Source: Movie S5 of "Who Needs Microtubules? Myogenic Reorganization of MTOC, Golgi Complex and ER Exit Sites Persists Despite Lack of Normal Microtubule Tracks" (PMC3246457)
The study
The authors use the mouse skeletal muscle cell line C2, which grows as single myoblasts and fuses into multinucleated myotubes, and test how microtubules, centrosomal proteins, Golgi complex and ER exit sites depend on one another during differentiation.

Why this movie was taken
It is part of a comparison of myoblasts and myotubes after acute nocodazole, a drug that depolymerizes microtubules. It shows one living, undifferentiated myoblast expressing EB3-GFP, a tagged protein that binds the plus ends of growing microtubules (a related figure legend says EB1-GFP; the movie caption says EB3-GFP). The cell had 5 µg/ml nocodazole for 1 hour, then three washes; filming restarted once focus was restored. Movie S4 is the same cell before the drug. Single panel, confocal, 37°C, with contrast apparently inverted (darker means more GFP). Acquisition was 1 frame per second; whether the file keeps every frame is not stated. No clock or scale bar is visible in the frames supplied.

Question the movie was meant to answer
How does the EB3-GFP signal change in time and place within a myoblast after nocodazole is removed?

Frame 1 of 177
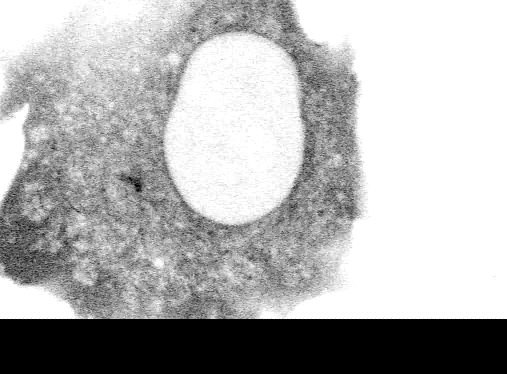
This C2 myoblast is just out of nocodazole, and most of its EB3-GFP is spread through the cytosol instead of riding on microtubule ends. EB3 normally recognises the freshly added, GTP-like tubulin at a growing plus end and leaves as that lattice matures, so each growing microtubule carries a short moving comet. In undifferentiated myoblasts, as in many proliferating cells, the centrosome next to the nucleus nucleates many of these microtubules; in myotubes that role shifts largely to the nuclear envelope. Depolymerisation followed by washout tests where growth restarts and how fast.

The cytoplasm shows a grainy haze with no clear population of comets, as expected if few plus ends are available to bind. The nucleus excludes the probe, and pale patches in the cytoplasm are probably vesicles or other organelles that exclude it too. The one strong accumulation is a compact, slightly elongated focus beside the nucleus, in the position expected of the centrosome, although no centrosomal marker confirms this. It could be EB3 held at the centrosome, short microtubules that survived the drug, or the first new ends crowded together after the washes. A faint short streak or two nearby hints at regrowth, but a single frame cannot show growth. The nuclear rim has no comparable foci.

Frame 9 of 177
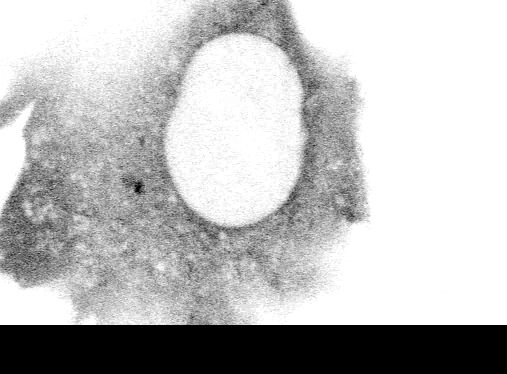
The myoblast has not yet rebuilt a visible microtubule array: most EB3-GFP stays in the cytosol, and no procession of comets leaves the juxtanuclear focus. That focus stays in place and keeps its strong signal, while its side extension becomes fainter and more diffuse, leaving a rounder core. This persistence favours EB3 held at the probable centrosome, or at short microtubules anchored there, over one plus end passing through.

Farther out, a faint thin streak between the focus and the cell edge also persists in nearly the same place. A growing tip would probably have moved on if these frames span about 8 seconds, so EB3 may be weakly coating a surviving or newly formed microtubule; any lengthening is too slight to call. Small specks near the nucleus appear singly and cannot be linked into tracks, including one between the focus and the upper nuclear flank now. They could be early plus ends or noise. The smoother cytoplasm and fading thin margins probably reflect focus drift, not EB3 redistribution.

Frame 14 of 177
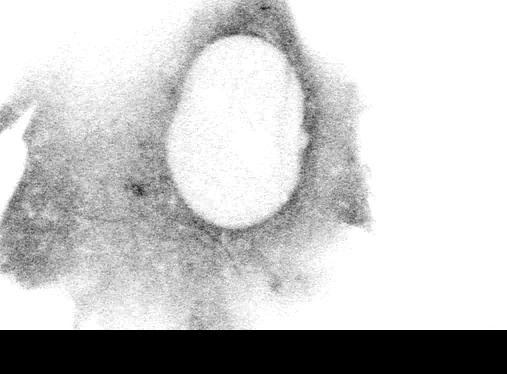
The myoblast still shows no burst of outward-growing plus ends, but single microtubules are becoming easier to see. Between the juxtanuclear focus and the cell edge, the faint streak now reads as a longer, thin, nearly straight fibre, and a second fine line appears just below the nucleus. Neither carries a bright advancing tip, so EB3-GFP is probably binding weakly along the lattice, as it can when overexpressed. These fibres could be drug survivors or early regrowth.

The focus stays compact until the last of these frames, then turns paler and more diffuse without shedding any comet that can be followed. Organelle voids blur and the nuclear outline changes at the same time, so a shift in focal plane explains this, and perhaps the fibre's apparent lengthening, better than sudden EB3 release. The speck near the upper nuclear flank has gone, so it gives no evidence of sustained growth. Small spots above the nucleus and near the lower margin persist but trace no clear path.

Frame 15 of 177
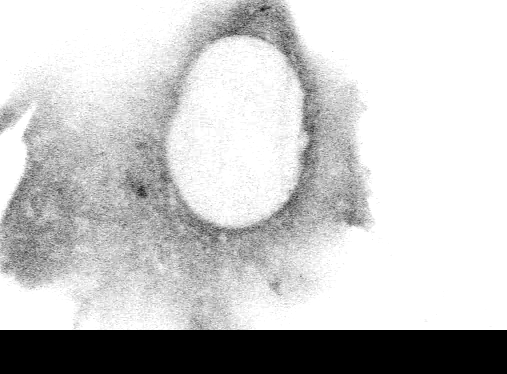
The myoblast has not visibly moved into regrowth over this single frame step: EB3-GFP remains mostly cytosolic, and no comet leaves the juxtanuclear focus. The focus stays as pale as one frame earlier and looks slightly more drawn out, with a weaker shoulder pointing away from the nucleus. It sits in the same place, so a stable EB3 pool at the probable centrosome is still likely. Its paling comes with blurring of the thin margins and organelle voids, so loss of focus explains it better than EB3 leaving, and growth there could be going on unseen.

The fibre between the focus and the cell edge has nearly dissolved into the cytosolic haze, and the fine line below the nucleus can no longer be made out. If about one second has passed, this is probably too fast for ordinary microtubule shortening, which typically runs at tenths of a micrometre per second. The fibres more likely slipped out of the focal plane or into the noise, so their clearer appearance earlier should not be counted as regrowth. The spots above the nucleus and near the lower margin stay put, unlike advancing plus ends.

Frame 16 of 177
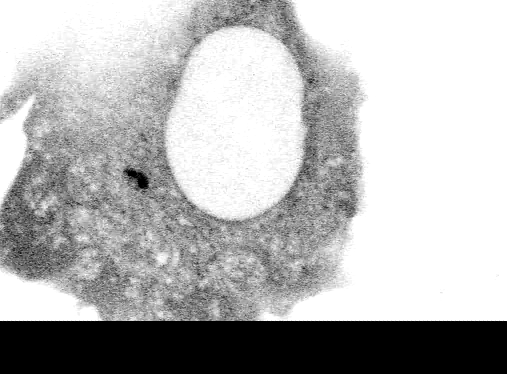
The myoblast now shows far more EB3-GFP at its probable centrosome, the first good sign that microtubule nucleation is restarting there. The weak focus with its shoulder has become an intense, bent, two-lobed body. It stands out much more strongly from the surrounding cytosol than before, so many short new plus ends are probably crowded together. The lobes could be two centrosomes or separated centrioles, or one centrosome with a short microtubule bundle. No comet or fibre has yet left it, and the nuclear rim shows no comparable sites.

The sudden step is mostly a refocus: the nucleus shifts and organelle voids sharpen throughout the cytoplasm at once. The EB3 gain is nevertheless real, because frame 1 was about as sharp and its focus covered only about a third of the present area. The gain therefore built up at some point during frames 2-16, hidden in part by the blur. The voids keep nearly the pattern they had in frame 1, as expected after about 15 seconds, so a pause of minutes here is unlikely and frames 1-15 probably already follow the washes.

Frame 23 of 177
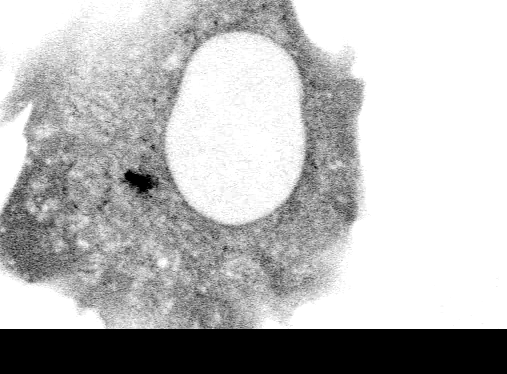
The myoblast is now restarting microtubule growth at its probable centrosome, where new plus ends appear to be pushing outward as a small aster. The EB3-GFP body enlarges from the first step and roughly doubles its area in seven frames. It keeps its bent, two-lobed outline until about frame 20, then fills in and broadens, mainly toward the nucleus, with a ragged fringe of small dots. EB3 simply accumulating at a fixed centrosome should have enlarged the body without fraying its edge. The cytoplasm stays in reasonable focus throughout, so the spread is hard to explain optically, and it strengthens the case that the gain at frame 16 was real nucleation.

Free tubulin is probably recovering as nocodazole leaves, favouring the centrosome because its γ-tubulin complexes provide ready templates. EB3 dots also appear above the nucleus, along its flank facing the focus and on the far side. They could be early non-centrosomal plus ends, but none can be followed as a track. In undifferentiated myoblasts recovering from cold, only about half of the new EB3 ends came from the centrosome (PMC2788420), so some local starts would not be surprising. The nuclear rim still has no focus comparable to the main one.

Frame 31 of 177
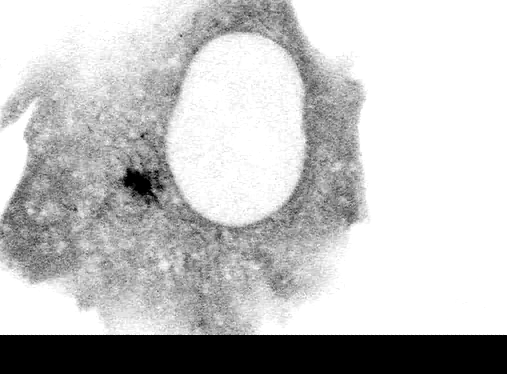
The myoblast is now building a recognisable microtubule aster: the ragged fringe around its probable centrosome lengthens into separate radial spikes. The EB3-GFP body first broadens, then from about frame 28 bristles on several sides, and by frame 31 one of the longest spikes points toward the lower nuclear flank. The core stays intense as the spikes extend, so nucleation there is probably continuing as older plus ends move outward. This progressive, directional growth supports the regrowth reading at frame 23; organelle voids blur slightly meanwhile, so sharper focus does not explain it.

The spikes remain joined to the core, with no free comet yet followed into the outer cytoplasm. These microtubules may still be so short that an EB3-rich cap covers much of their length. Short EB3 marks persist just above the aster, perhaps escaped tips or separate Golgi-associated nucleation. Dots along the far nuclear flank come and go without forming an aster, so growth remains mainly centrosomal.

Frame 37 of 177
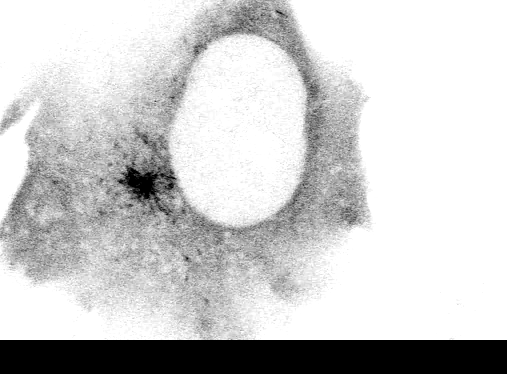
The myoblast is enlarging its centrosomal aster, with microtubules now growing far enough for EB3-GFP at their ends to separate partly from the core. The spike toward the lower nuclear flank lengthens over several frames and breaks into an oblique line of short marks. A looser fan of fine streaks spreads above the core, and from about frame 35 marks reach the facing nuclear edge. The core stays intense, so new microtubules probably keep starting there. The fan's spread from the aster makes escaped tips the likelier source of the earlier marks above it, though Golgi-associated nucleation remains possible.

Discrete EB3 marks also appear far from the aster by frames 36-37: spots below the nucleus and a short streak near the cell edge above it. They are probably growing ends, but none can be traced back to the centrosome, so local nucleation or surviving microtubule seeds could explain them. The cytosolic haze pales while thin margins blur, just as it did in frames 1-15 when there were no comets to take up EB3, so focus drift is the likelier cause than recruitment to plus ends.

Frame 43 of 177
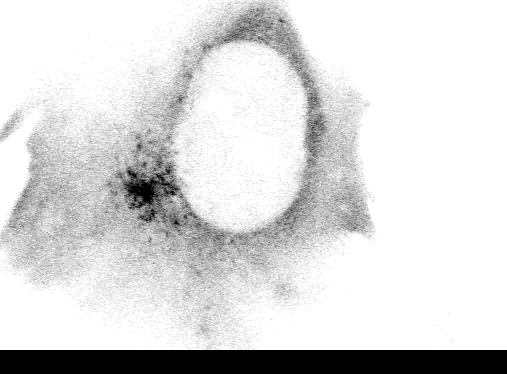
The myoblast's aster is loosening into separate growing ends: EB3-GFP that formed a nearly solid mass now shows a core surrounded by many short, discrete marks. The fringe on the nuclear side and toward the lower nuclear flank becomes more crowded through frames 39-41, and by frame 43 clumps are separated from the core by paler gaps. This is expected as microtubules lengthen, because EB3 leaves the maturing lattice and stays mainly at each tip. The aster as a whole keeps widening and its core remains the strongest site, so nucleation there probably continues, but no single mark can be followed outward for long.

The densest part of the core becomes smaller from frame 41, but the thin margins, organelle voids and then the nuclear edge blur at the same time. Focus is therefore drifting away from this plane, and the smaller core need not mean less EB3 there. The outlying spots below the nucleus also fade by about frame 40, so they give no evidence of sustained growth far from the aster. Dots along the nuclear edge still form no second aster.

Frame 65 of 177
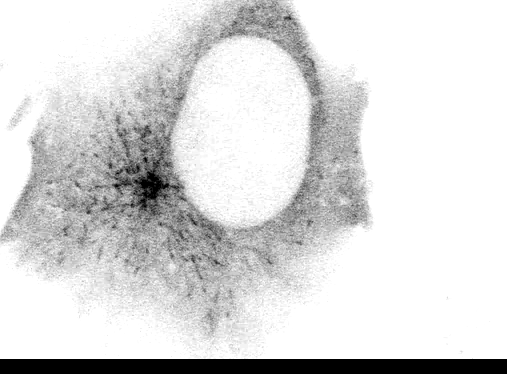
The myoblast now converts its compact aster into a broad radial array, with growing plus ends spreading from the probable centrosome through much of the cytoplasm on that side of the nucleus. EB3-GFP streaks crowd around the core at frame 47, fan toward the near cell edge by frames 54-58, and by frame 65 lie well out toward that edge and below the nucleus. Most point along radii from the core, and several can now be followed outward over successive frames, so the centrosome is their likeliest source. If the nucleus is about 15-20 µm long and every frame is one second, single ends advance about 0.2-0.3 µm/s, an ordinary microtubule growth rate and much the same as in this cell before the drug. A few marks near the cell edge at frames 54-55 lie ahead of the dense fan, so some may have started locally.

The core is large and dense until about frame 58, then shrinks while streaks multiply outside it. Probably the first, nearly synchronous cohort has grown away, while nucleation continues more slowly.

The cytosolic haze darkens and organelle voids sharpen together at frame 47, so focus has returned; this, not any change in EB3 binding, explains the haze. The nuclear rim remains without asters.

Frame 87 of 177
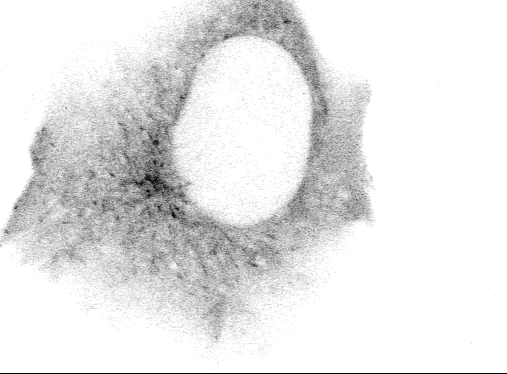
The myoblast is moving from a burst of centrosomal regrowth toward a more dispersed, interphase-like array. The probable centrosome loses its broad EB3-GFP halo, contracts to a small dense body by frames 76-80, then breaks into a paler cluster of short marks by frame 87. Nucleation there probably continues, but with fewer new ends crowded together as the first cohort grows away and regrowing polymer takes up free tubulin.

Growing ends meanwhile extend the array around the nucleus. Streaks follow its lower flank and fan out beneath it by frames 80-83, and marks appear along the upper flank. Dots also collect at the near cell edge, where arriving plus ends may pause or turn, although none can be followed there.

Comets look fainter by frame 87. Slower growth would shorten the EB3-binding cap, but bleaching or slight defocus could also contribute, so the core's dimming is not all necessarily reduced nucleation. The nuclear rim still forms no aster.

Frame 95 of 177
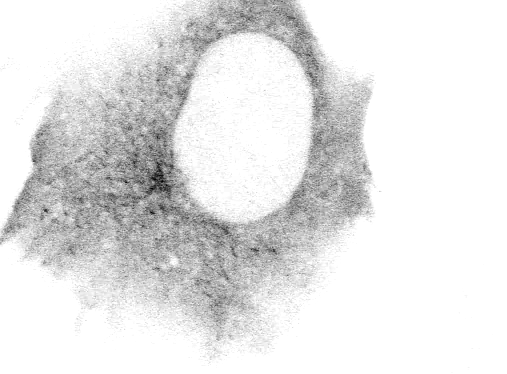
The myoblast keeps its radial array running, with the probable centrosome still feeding it while growing ends spread through the rest of the cytoplasm. The EB3-GFP core looks denser and tighter at frames 88-90 than at 87, so part of its loosening there was a fluctuation or softer focus. Its overall decline continues all the same: by frame 95 the core covers little more than half its area at frame 87, while the cytosolic haze keeps about the same strength. Uniform bleaching would have dimmed both, so fewer new ends are probably crowded at the centrosome. The core also takes on a wedge shape along the facing nuclear edge by frame 94. New ends leaving mainly in that direction could produce the wedge, but so could a small tilt or focus change.

Short streaks around and beneath the nucleus rearrange between frames, as expected of moving plus ends, and some dots lie in the tapering projection below it by frame 92. Fine, partly curved lines also appear between the core and near cell edge, especially at frames 91 and 95. They are probably longer microtubules weakly coated with EB3, or aligned comets. Comets look less distinct at frame 95, but one softer frame cannot show that growth slowed.

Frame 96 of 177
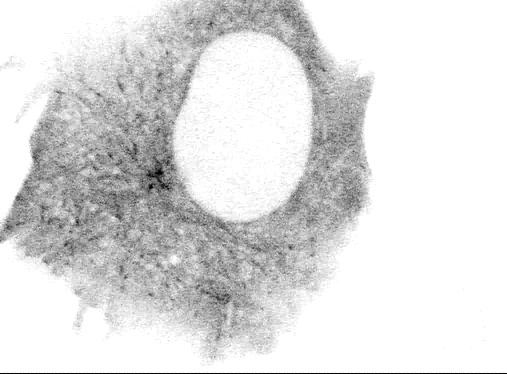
The myoblast is still nucleating microtubules at its probable centrosome, and its radial array now clearly reaches the thin outer cytoplasm. The pale wedge of EB3-GFP beside the nucleus resolves into a small star of short arms and dots, as expected where new plus ends keep leaving in several directions. Discrete streaks fan from it toward the upper cell margin, mostly along radii, and others lie near the lower edge and at the base of the lower projection.

This step is not one second of growth: thin margins, slender edge processes and organelle voids sharpen together across the cell, so a refocus toward the flat periphery explains it. The organelle pattern itself barely changes, so a long pause is unlikely. Many of these ends were probably already there, and no growth rate can be read across this step. The softer comets and wedge-shaped core at frames 94-95 were therefore probably focus effects rather than slower or directional growth. The core does not regain strength with the sharper focus, however, so its decline is not just optical. The nuclear rim still shows no aster.

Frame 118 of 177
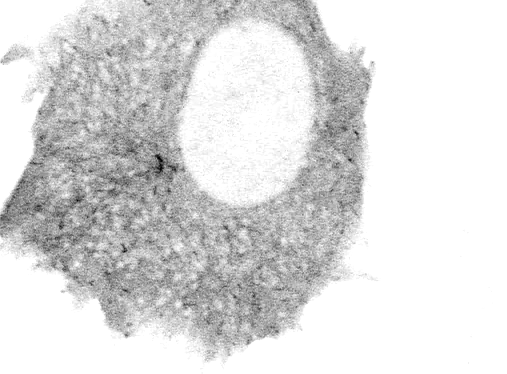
The myoblast now spreads growing plus ends through nearly the whole cytoplasm, as its array becomes less dominated by the probable centrosome. The star there shrinks by frame 107, loosens into short streaks at frame 111, almost disappears at frame 114, then returns as a small, sharply curved body with a few nearby marks. Nucleation probably continues there at a lower rate: the core's decline through frame 95 goes on here although the cytosolic haze holds steady and the cell stays sharp. The brief loss alone is no evidence of a stop: the nuclear outline narrows and softens, suggesting focus is drifting toward the cell's underside.

EB3-GFP dots and short streaks become scattered below the nucleus and along the lower and far margins, where microtubules probably grow into the periphery. The lower margin also fills out between its projections. In fibroblasts, microtubule regrowth activates Rac1 and promotes lamellipodial protrusion, so real spreading is possible, but a lower focal plane would also reveal thin lamella. The nuclear rim still forms no aster.

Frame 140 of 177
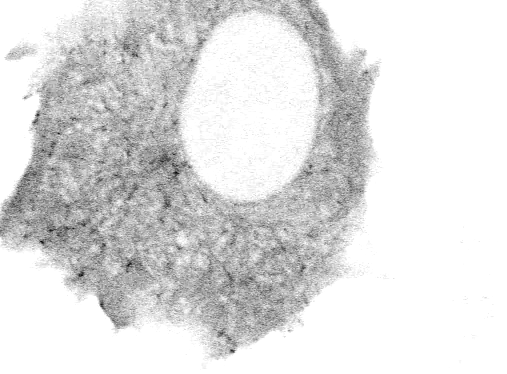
The myoblast now seems to be settling toward a steady, dispersed array, with a modest centrosomal source feeding microtubules that already reach the periphery. The EB3-GFP body beside the nucleus repeatedly changes between a small star, paired clumps and a short bar without regaining its earlier halo, then is paler and looser at frame 140. The cytosolic haze hardly dims over these frames, so bleaching adds little and continued nucleation at a lower rate fits better. The body now stands out about as much as the juxtanuclear cluster did in this cell before nocodazole, so the regrowth burst at the centrosome has probably ended.

Faint lines run obliquely from this body toward the lower near edge at frames 129-136, and a short streak below it recurs in nearly the same place from about frame 130. Successive ends following one track, or weak lattice coating, would explain that better than a single growing tip. By frame 140, EB3 marks sit at the near edge and along the lower projections, where plus ends probably arrive, pause or are captured.

The lamella between those projections pales again from about frame 120, so the filling-out I noted at frame 118 was not sustained spreading; focus or local thinning could explain it. The nuclear rim carries only isolated marks.

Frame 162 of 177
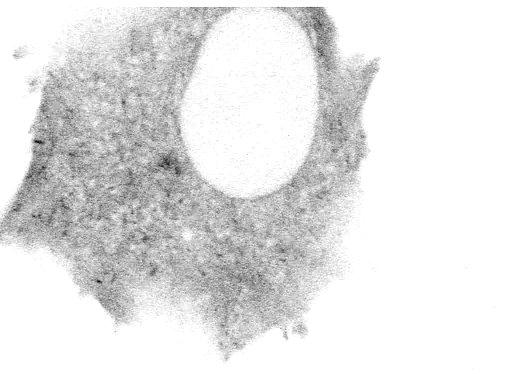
The myoblast holds a near-steady array, with microtubules still starting at the probable centrosome while others grow close to the cell edge. The paired clumps of EB3-GFP beside the nucleus condense into a small dark core by frames 147-151, become a star at 155 and a short bar at 158, then pale again at 162. The dimming at frame 140 was therefore part of this fluctuation, not a further step down. Only a few new ends probably lie near the centrosome at once, so each departure changes its shape. The ends that can be followed elsewhere now run inward and sideways as often as outward, unlike the early fan.

A thin line runs from the core toward the upper near edge at frames 147-151, probably comets following one path or weak lattice coating. The recurring streak below the core is gone by frame 147, so it did not mark a lasting site. A strong streak near the lower margin from frame 144 shifts slowly toward that margin over a few frames, as a growing end would. Another at the near edge is seen only at frame 162, with no approach in the frames before, so it cannot be called an arriving plus end; it may have swung in from another plane. Comets look sparser, but bleaching or defocus may explain that. The nuclear rim forms no aster.

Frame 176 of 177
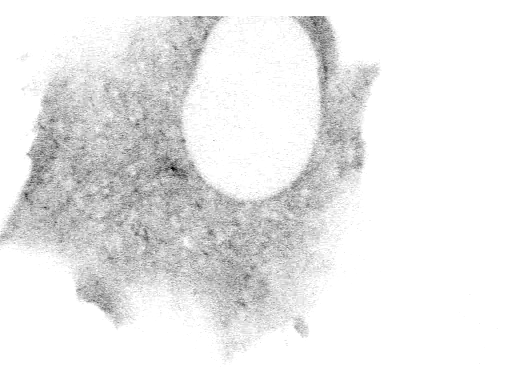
The myoblast keeps its dispersed array near steady state, with the probable centrosome still nucleating a few microtubules at a time. The EB3-GFP there opens from a star at frame 164 into a bent bar at 167-169, loosens at 171, then draws back to a small dense point with a shoulder at 174-176. It never rebuilds the early halo, so this again looks like small groups of ends starting and leaving.

The strong streak at the near edge is gone in the very next frame, too brief to show an end growing or stopping. A strong, bent mark then forms at the same edge at frames 166-167, and marks at 169-171 lie mostly along it. Some plus ends probably reach the membrane, bend and grow parallel to it, although no single one can be followed through the turn.

Comets become sparser by frame 176, but thin margins and slender processes fade too, so focus drift or bleaching may explain this better than slowing growth. The nuclear rim still forms no aster, leaving the centrosome the only clear regrowth centre in this focal plane.

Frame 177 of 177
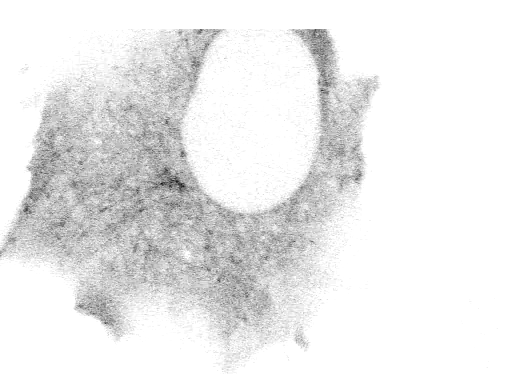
The myoblast ends the movie still nucleating microtubules at its probable centrosome, so the contraction at frame 176 was another fluctuation. The small dense point of EB3-GFP opens into a larger cluster with short arms toward the nucleus and the near cell edge, as expected when several new plus ends start close together. Faint, roughly radial streaks line the cytoplasm between this cluster and the near lower edge, consistent with ends growing outward, although focus is still soft and one frame cannot show their movement or whether comets are recovering.

The whole cell is displaced together with the image border, so this is realignment, not migration. The organelle pattern is otherwise as well preserved as between any two neighbouring frames, so no pause in filming is evident. Cell shape is otherwise unchanged. A few dots touch the facing nuclear edge, but the rim forms no aster: in this plane, regrowth remained mainly centrosomal to the end.

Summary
In this myoblast, EB3-GFP marks where microtubules are growing, and after nocodazole they regrow mainly from one juxtanuclear site, probably the centrosome. Times assume one second per frame. The steps at frames 16, 47 and 96 are refocusing and those at 41 and 177 realignment; the organelle pattern checked across them shows no long pause. At 1-15 s EB3 is mostly cytosolic, with a small persistent focus, no followable comets and worsening focus. At frame 16 the focus is an intense two-lobed body about three times its area in the similarly sharp frame 1, so EB3 gathered there during the blurred interval. Its area doubles again by 23 s; it bristles into an aster by 31 s and loosens into separate ends by 43 s. By 65 s streaks radiate through the cytoplasm on the centrosome's side of the nucleus, and single ends advance about 0.2-0.3 µm/s if the nucleus is 15-20 µm long, much as before the drug. From about 60 s the core shrinks steadily, and by 118 s marks are scattered to the margins. The core then fluctuates through 177 s at about the prominence of the juxtanuclear cluster in Movie S4, consistent with lower, continuing nucleation in a dispersed array.

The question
Largely answered. EB3-GFP changes from cytosolic haze with one weak focus (frames 1-15), to strong accumulation there (16-23), an expanding aster (31-65), then scattered marks with a modest core (118-177). The spatial answer is clear: regrowth is mainly centrosome-like, and the nuclear rim forms no aster in this plane. A minority of ends may start elsewhere. The onset falls within frames 2-16 but is blurred, and washout time is unknown. Falling comet numbers after about frame 160 may be focus or bleaching. No centrosomal marker is present, and one cell cannot establish the difference from myotubes.

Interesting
1. EB3 stays at the focus before any aster forms (frames 1-15). It may be held by centrosomal proteins (EB3 has been found at centriolar satellites, PMC4518901), by drug-resistant microtubule stubs, or by the first short ends. Confidence is high for persistence, low for cause. Labelling γ-tubulin and tubulin, with cold plus nocodazole to remove stubs, would separate these.

2. Core EB3 overshoots, then falls (frames 16-118), to about its pre-drug prominence. The cytosolic haze is as strong at frame 113 as at 47 while the core loses more than half its excess signal, so bleaching is not the main cause. A synchronous cohort may leave and deplete free tubulin, or accumulated nucleation factors may disperse. Confidence is high for the fall, low for its cause; the clipped display hides the true peak. Z-stacks and counts of departing comets would test it.

3. The far side of the nucleus acquires distinct ends late: few at frame 65, clear streaks near that margin at 118. The nucleus may obstruct direct growth, so ends must go around or start locally. Confidence is low because focus changed at 96. Fast volumetric tracking, with laser ablation of the centrosome after washout, would show their origin.

